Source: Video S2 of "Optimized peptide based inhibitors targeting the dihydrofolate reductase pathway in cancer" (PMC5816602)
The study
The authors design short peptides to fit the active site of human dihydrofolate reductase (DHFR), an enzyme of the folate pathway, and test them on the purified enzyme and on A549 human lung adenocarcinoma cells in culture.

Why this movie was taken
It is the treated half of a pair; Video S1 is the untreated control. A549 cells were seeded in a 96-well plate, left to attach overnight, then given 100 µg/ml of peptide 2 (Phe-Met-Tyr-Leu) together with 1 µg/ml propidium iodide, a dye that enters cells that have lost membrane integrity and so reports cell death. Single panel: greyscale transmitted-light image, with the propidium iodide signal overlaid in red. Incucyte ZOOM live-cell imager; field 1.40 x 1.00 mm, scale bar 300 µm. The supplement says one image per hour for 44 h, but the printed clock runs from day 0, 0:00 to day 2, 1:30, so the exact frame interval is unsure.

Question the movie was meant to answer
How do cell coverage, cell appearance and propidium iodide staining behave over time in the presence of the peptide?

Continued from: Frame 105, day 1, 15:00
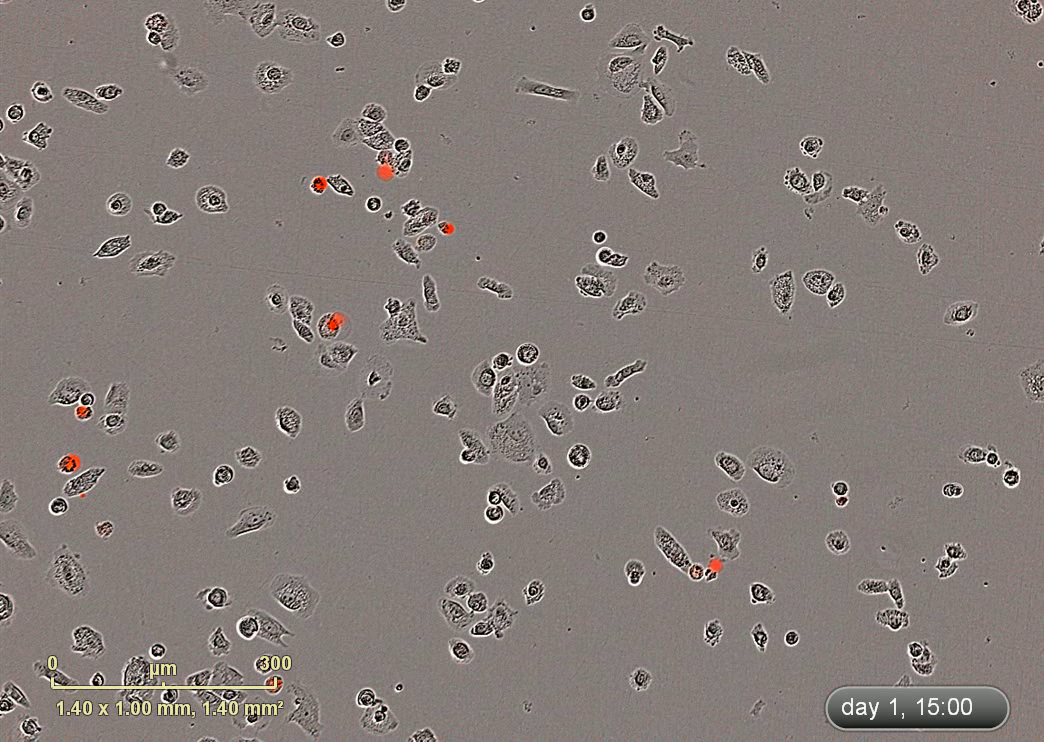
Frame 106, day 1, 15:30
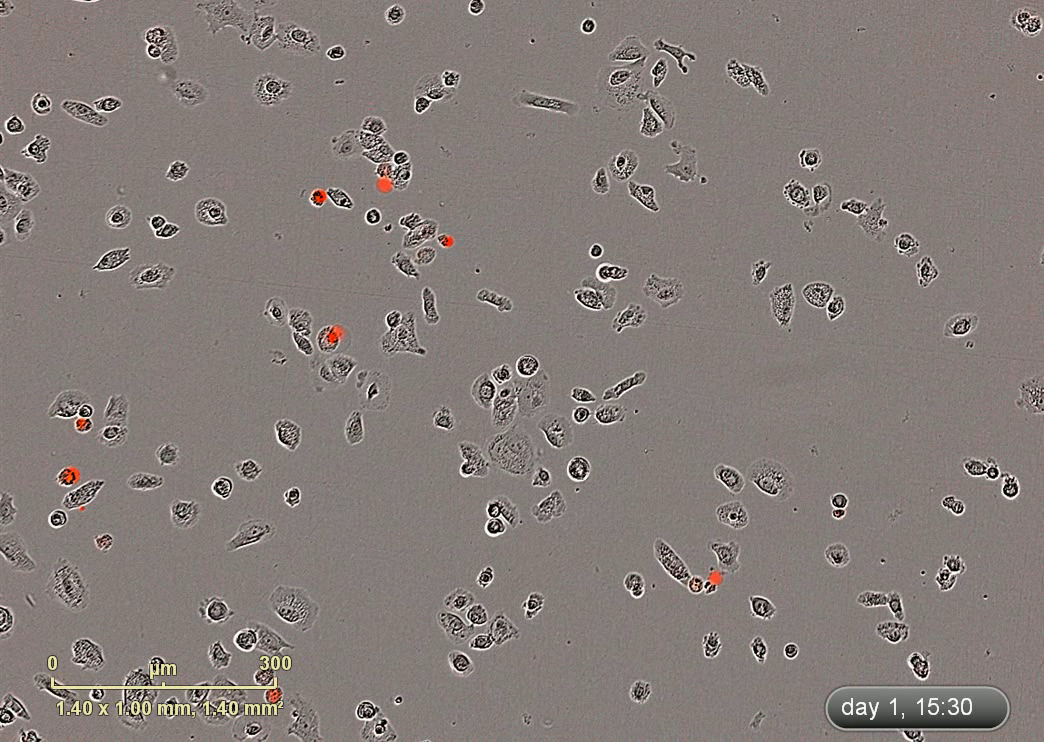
No further A549 cell clearly admits propidium iodide over this half hour, extending the pause in new membrane failures to about an hour and a half, but at least one more cell starts to collapse. Near the lower-right corner, a spread cell lying under a round one has begun to draw in at 15:00 and is a compact oval by 15:30, still unstained. Contraction before any dye entry is the order seen in earlier deaths, so the pause may not reflect recovery. Cells already permeable mostly keep their signal, and the lysed cell left of centre retains its faint ring, so its probable blister has neither burst nor grown visibly.

The thin-sheeted cell below it also changes. Its sheet, folded and uneven at 15:00, is now a broader rounded skirt around the same small, dark centre, with a separate-looking lobe on its upper left. It stays unstained, so its membrane probably still excludes the dye. The lobe could be a retracting fold or a shed fragment. Repeated reshaping favours working actin, in a cell that may still be stressed. No division is clear, and coverage is unchanged.

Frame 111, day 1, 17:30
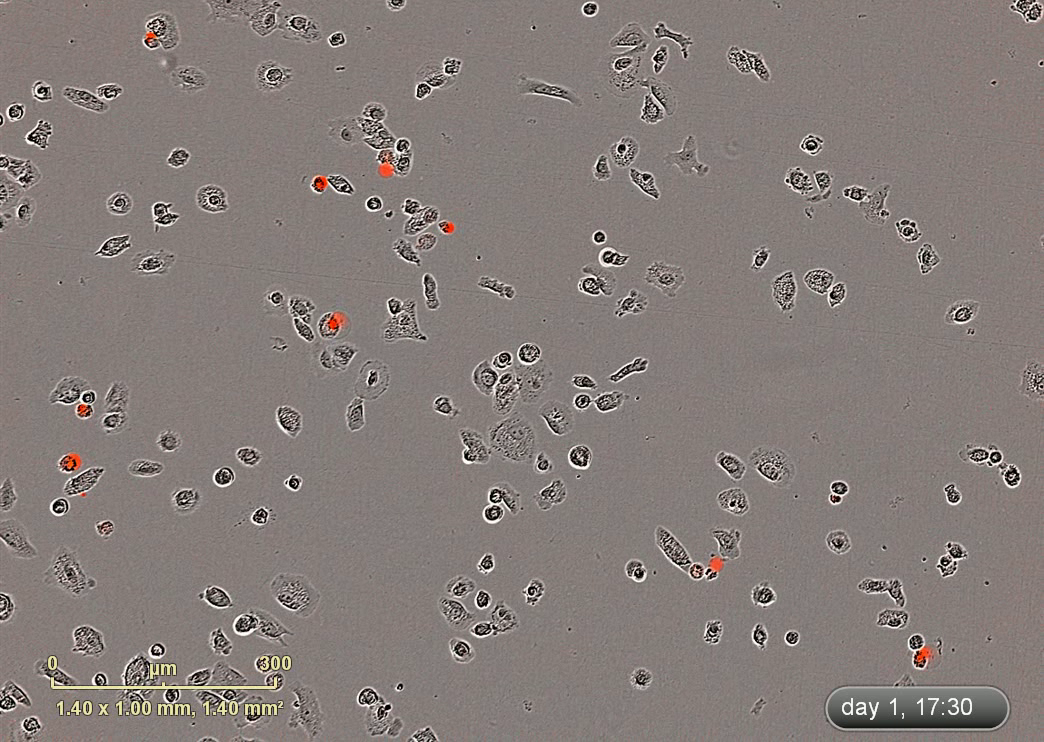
The pause in new membrane failures has ended, with A549 cells now dying at two separate sites. Near the lower-right corner, the cell that had contracted by 15:30 is unstained at 16:00, admits propidium iodide by 16:20 and carries a diffuse signal halo on one side from 16:40. Membrane failure thus follows contraction by about an hour, and the halo again suggests necrotic lysis with a plasma-membrane blister. At the top left, a small round body against a broader neighbour is unstained at 15:30 and strongly stained at 16:00; the corpse whose signal faded earlier is a different round cell just above it, so this is a new failure. The bottom-left cell that stained at 14:00 has lost most of its signal by 16:00.

An elongated lower-left cell collapses between 15:30 and 16:00 into a compact, pointed body that stays unstained, trailing thin retraction fibres. Its irregular outline looks more like early death than mitotic rounding, though neither is proven. The thin-sheeted cell regains a continuous edge by 16:00, loses it at 16:40 and recovers by 17:30. The separate-looking lobe disappears, favouring a retracting fold. Near the top, a star-shaped cell extends a protrusion, so other cells remain motile. Coverage scarcely changes.

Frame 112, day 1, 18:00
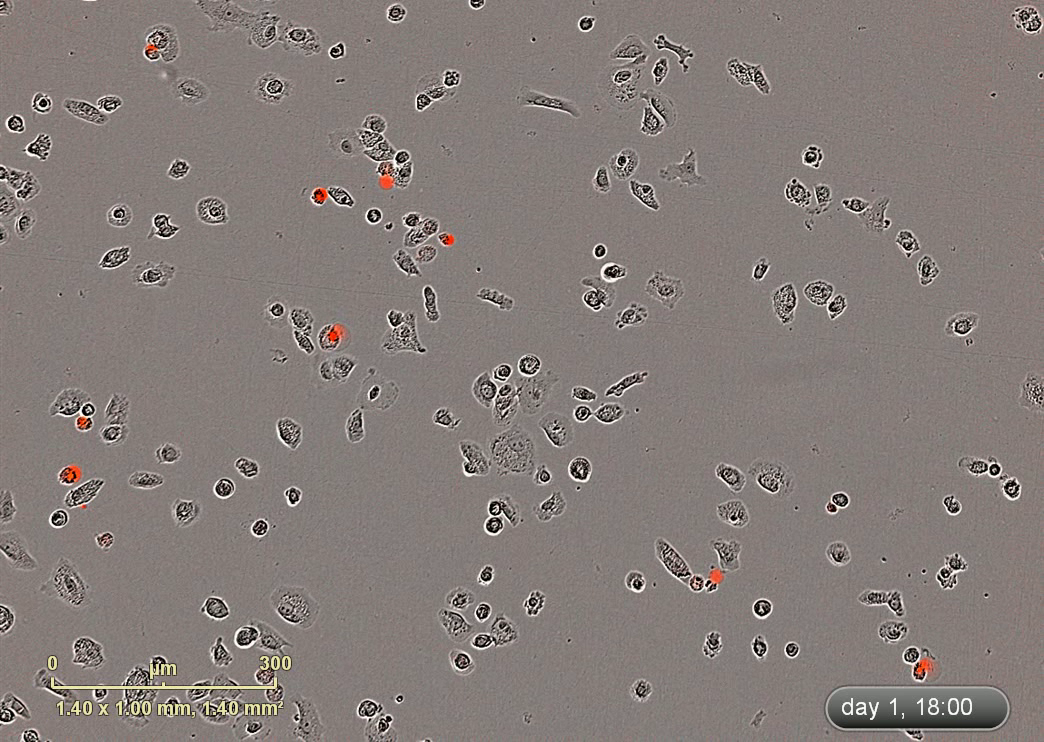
The A549 culture changes little in this half hour, with no new membrane failure. Right of centre, the smaller, lower body of a round doublet shows weak propidium iodide. It is the remnant of the first cell to die, still attached to its partner and near the detection limit, so it is not another death. Its larger partner has excluded the dye for about 40 h, which shows that contact with a corpse alone does not kill a neighbour.

In the lower left, the cell that collapsed by 16:00 has lost its points and become round, still unstained, with small specks beside it. The thin-sheeted cell left of centre loses its continuous edge once more: its sheet becomes faint and ragged, with a small knob at the upper margin, around the same dark centre. It stays unstained. Repeated loss and recovery still suggests a working cytoskeleton. Near the lower right, an unstained polygonal cell becomes more rounded, which could mean loosening adhesion, mitotic entry or early death. The lysed cells keep their signal beside the body, while most neighbours remain attached, without a clear division or gain in coverage.

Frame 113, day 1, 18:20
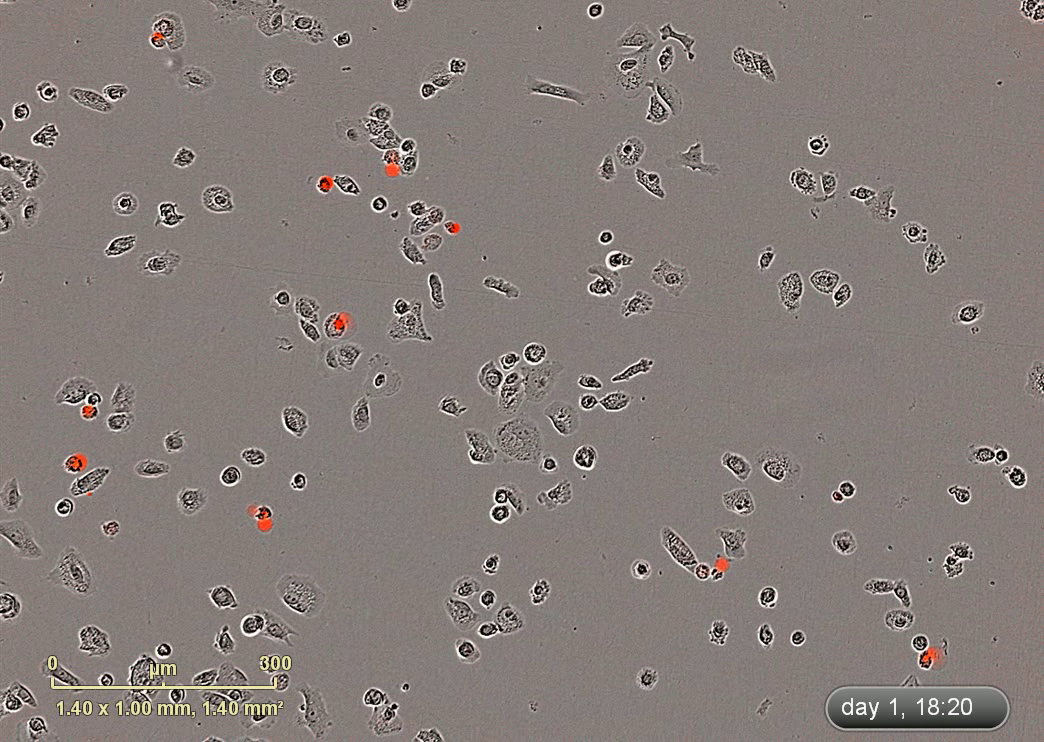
Another A549 cell has lost its membrane barrier, and quickly. In the lower left, an isolated round cell that excluded propidium iodide at 18:00 is strongly stained 20 minutes later. It is the elongated cell that collapsed between 15:30 and 16:00, so contraction preceded membrane failure by more than two hours, with pointed and then round unstained stages between. Much of the signal lies outside the dark body, in a bright disc on one side and a fainter one on another. The discs are probably membrane blisters holding leaked nucleic acid, as suggested for other lysed cells. Signal displaced between the two imaging channels is less likely, because the offset differs in direction from cell to cell.

The thin-sheeted cell spreads again, its ragged sheet becoming broader and scalloped around the same dark centre, still unstained. This repeated recovery again favours working actin over irreversible breakdown. Elsewhere, corpses keep their signal and most cells stay attached and unstained, with no clear division or gain in coverage.

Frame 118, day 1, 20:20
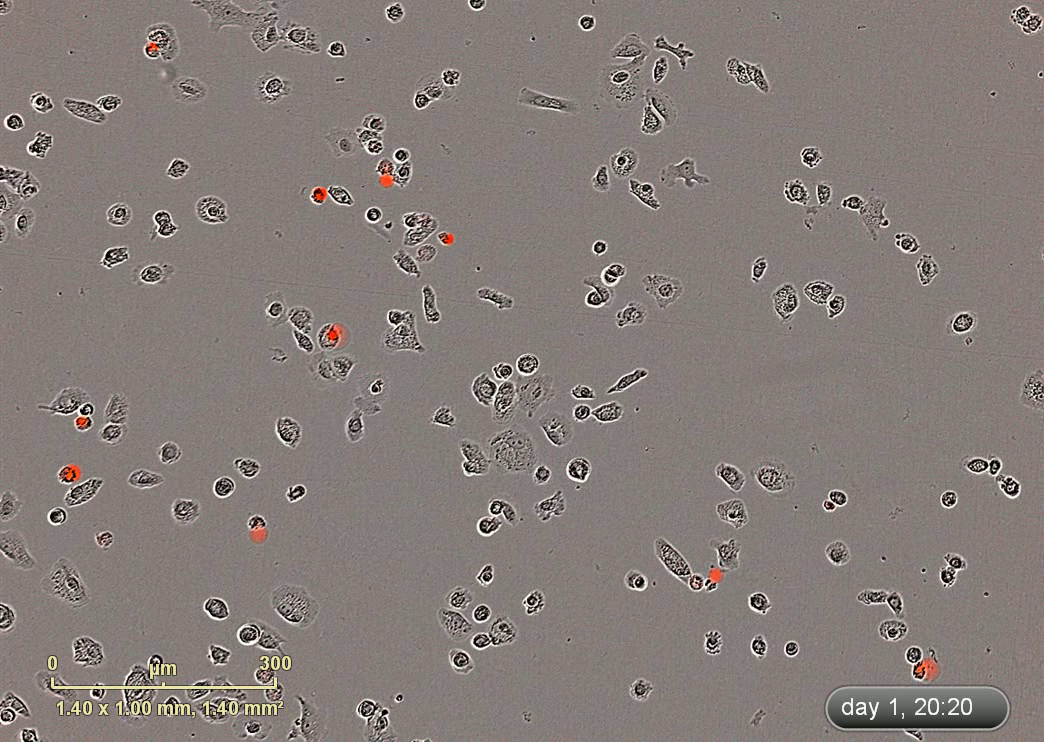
No further cell clearly loses its membrane barrier over these two hours, while the newest corpse loses part of its stained contents and then stabilises. In that lower-left cell, the fainter propidium iodide disc is nearly gone by 18:40, and the brighter one becomes larger and paler by 19:00. Total signal falls by about half within 40 minutes, then holds steady to 20:20. An early leak followed by dilution in a swollen, resealed or gel-like blister fits this better than continuous degradation. The lysed cell left of centre behaves differently: its diffuse halo, nearly empty earlier, spreads back around the ring, as if nucleic acid is slowly leaving the nucleus for the blister. Corpses therefore differ in how long they stay countable.

The thin-sheeted cell keeps cycling: its sheet is a complete ring at 19:00, a lobe to the upper right at 19:30, a ring again at 20:00, and a lobe toward its lower neighbour at 20:20. Such repeated re-extension needs working actin, and its changing direction argues against a passively torn edge. Swings in calcium or RhoA-driven contraction could pace it, but that is a guess. Elsewhere, a triangular cell above centre becomes multipointed and a lower-left cell extends a thin process. Coverage barely changes and no division is clear.

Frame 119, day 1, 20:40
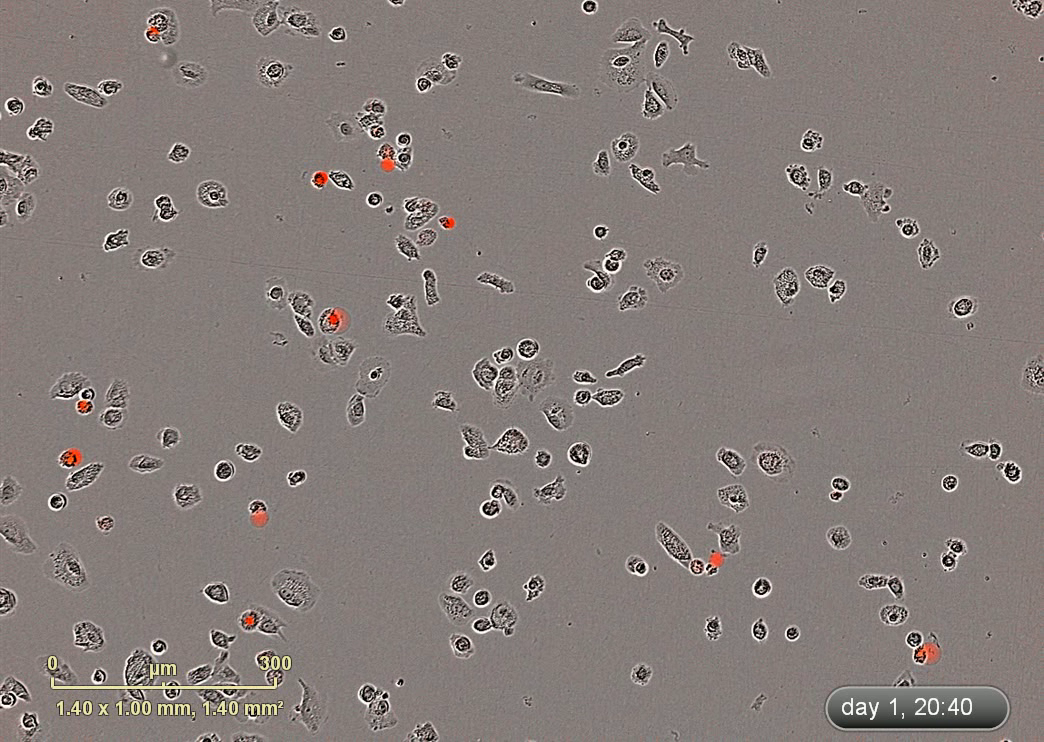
Membrane failure resumes: in the lower left, a round A549 cell against a spread neighbour excludes propidium iodide at 20:20 and carries strong signal by 20:40. It was already round, again placing rounding before membrane loss. The signal sits inside the body with no halo, so the dye has probably reached the nucleus before any blister has formed. The neighbour stays unstained.

In the central cluster, a very broad, well-spread cell contracts within 20 minutes into a compact, pointed body. Such speed suggests actomyosin contraction with release of adhesions. The angular outline looks less like mitotic rounding than early death, but it is unstained, and reversible retraction remains possible.

The thin-sheeted cell turns its lobe back into a complete oval skirt touching its lower neighbour, continuing its cycle. A cell near the left edge withdraws a long process, so protrusions elsewhere remain dynamic. Most cells stay unstained, without a clear division.

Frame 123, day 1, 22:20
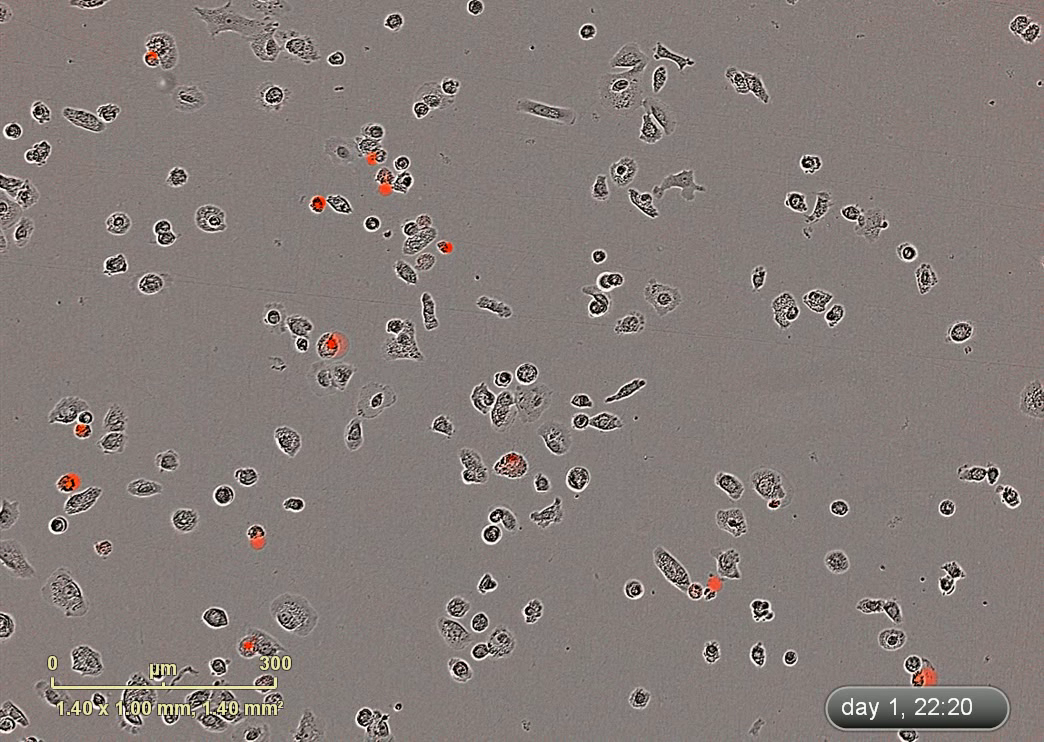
The broad cell in the central cluster that contracted by 20:40 was dying: propidium iodide enters its compact, pointed body weakly by 21:00 and builds up by 22:20. That rules out mitotic rounding and makes reversible retraction untenable. Contraction led to membrane failure in tens of minutes, and the gradual, patchy rise suggests a leak that widens as dye reaches the nucleus.

A second cell, in the upper-central cluster, round since about 19:30, stains by 21:30 and stays stained. The remnant of the first dead cell leaves its partner between 21:00 and 21:30, and a similar small, stained body is then found against a broad cell nearby, right of centre. It is most likely the same remnant, drifted and caught, so the count of deaths there does not rise.

Left of centre, a spindle-shaped cell next to the lysed one rounds by 21:30 and stays unstained. Near the lower right, a round cell becomes multilobed between 22:00 and 22:20, more like apoptotic blebbing than a clean division, though unstained. The thin-sheeted cell still cycles, throwing a lobe to one side at 22:00 and regaining a broad skirt by 22:20. Coverage scarcely changes.

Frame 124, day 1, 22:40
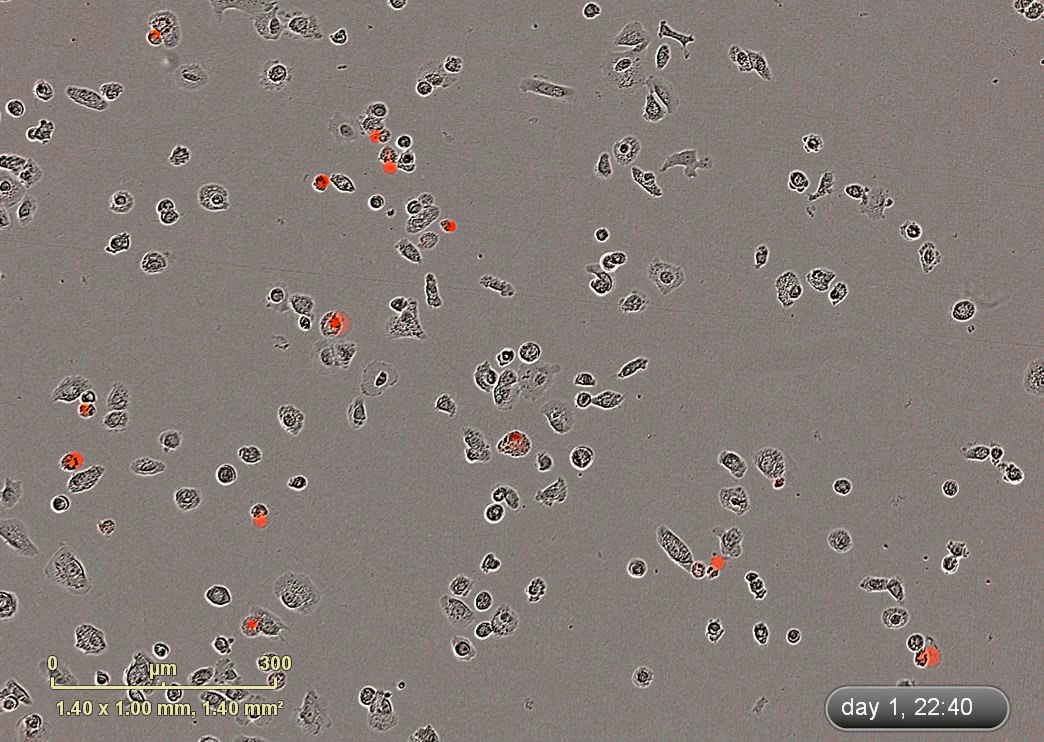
The A549 culture barely changes in these 20 minutes, and no further cell clearly loses its membrane barrier. The contracted central cell keeps filling slowly: its patchy propidium iodide signal rises by about a third, which fits a small, persistent leak more than sudden rupture. The lysed cell left of centre holds both its bright core and its diffuse halo, so corpses already permeable remain countable for now.

The multilobed cell near the lower right is still reshaping: its clustered lobes now form a short chain, and it excludes the dye. Changing lobes behind an intact membrane fit apoptotic blebbing, probably driven by actomyosin contraction, better than two daughters settling after division. Near the right edge, an isolated cell rounds up, which could be mitotic entry or early death.

The thin-sheeted cell keeps its sheet as a complete, scalloped oval around the small dark nucleus, while a cell to its upper left extends a short process, so some cells still protrude. Coverage is essentially unchanged, and no division is clear.

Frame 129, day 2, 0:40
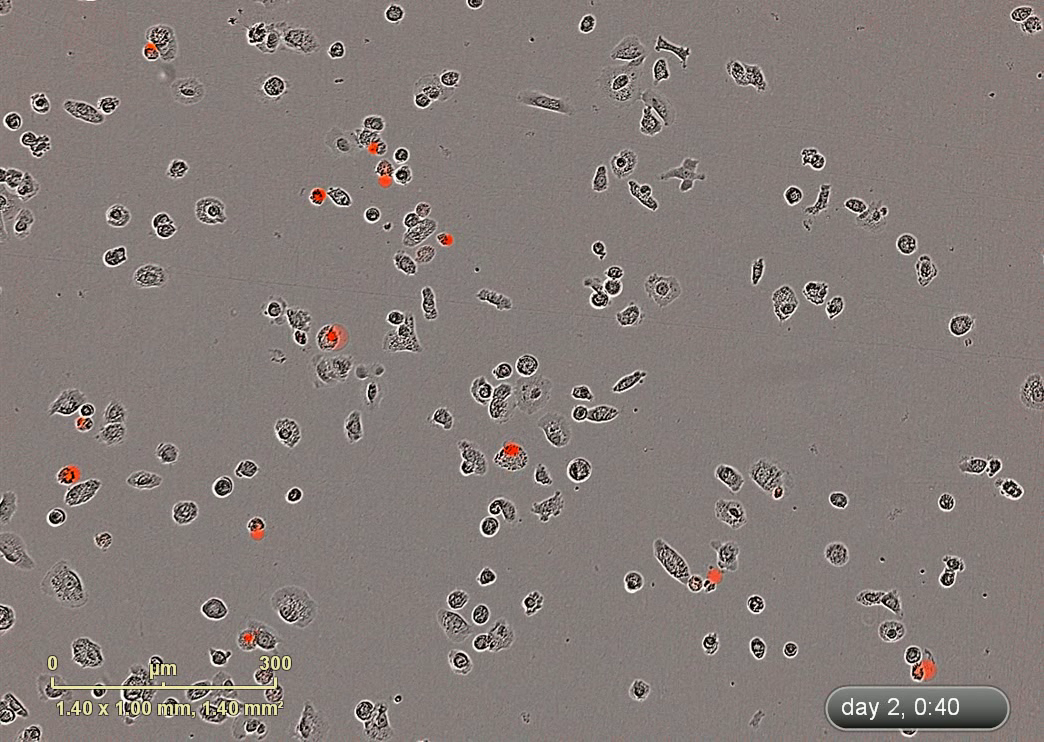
The dying central cell now fails completely. Its propidium iodide rises slowly and patchily through 23:30, then doubles by 0:00 into one bright focus, with a faint disc of signal beside the body for that frame only; afterwards the granular cytoplasm loses stain and the focus stays to 0:40. The slow leak has probably given way to rupture, with dye concentrating in the nucleus while cytoplasmic nucleic acid escapes.

No other A549 cell clearly becomes permeable. Near the top, a broad cell collapses between 23:30 and 0:00 into a dark, lobed, unstained body, again placing contraction before any membrane failure. The multilobed cell near the lower right draws back into one compact body by 23:30 to 0:00; its blebbing was at least partly reversible, so my apoptotic reading is weaker.

The thin-sheeted cell folds its sheet at 23:00 and restores it by 23:30, but at 0:40 has only a compact body with smooth, pale lobes beside it. These could be blisters marking terminal failure or another retraction, and the dye is still excluded. Near the right, a round cell looks like a doublet at 0:40, but its rim has bubbled throughout these two hours, so a large bleb is likelier than division. Coverage is unchanged.

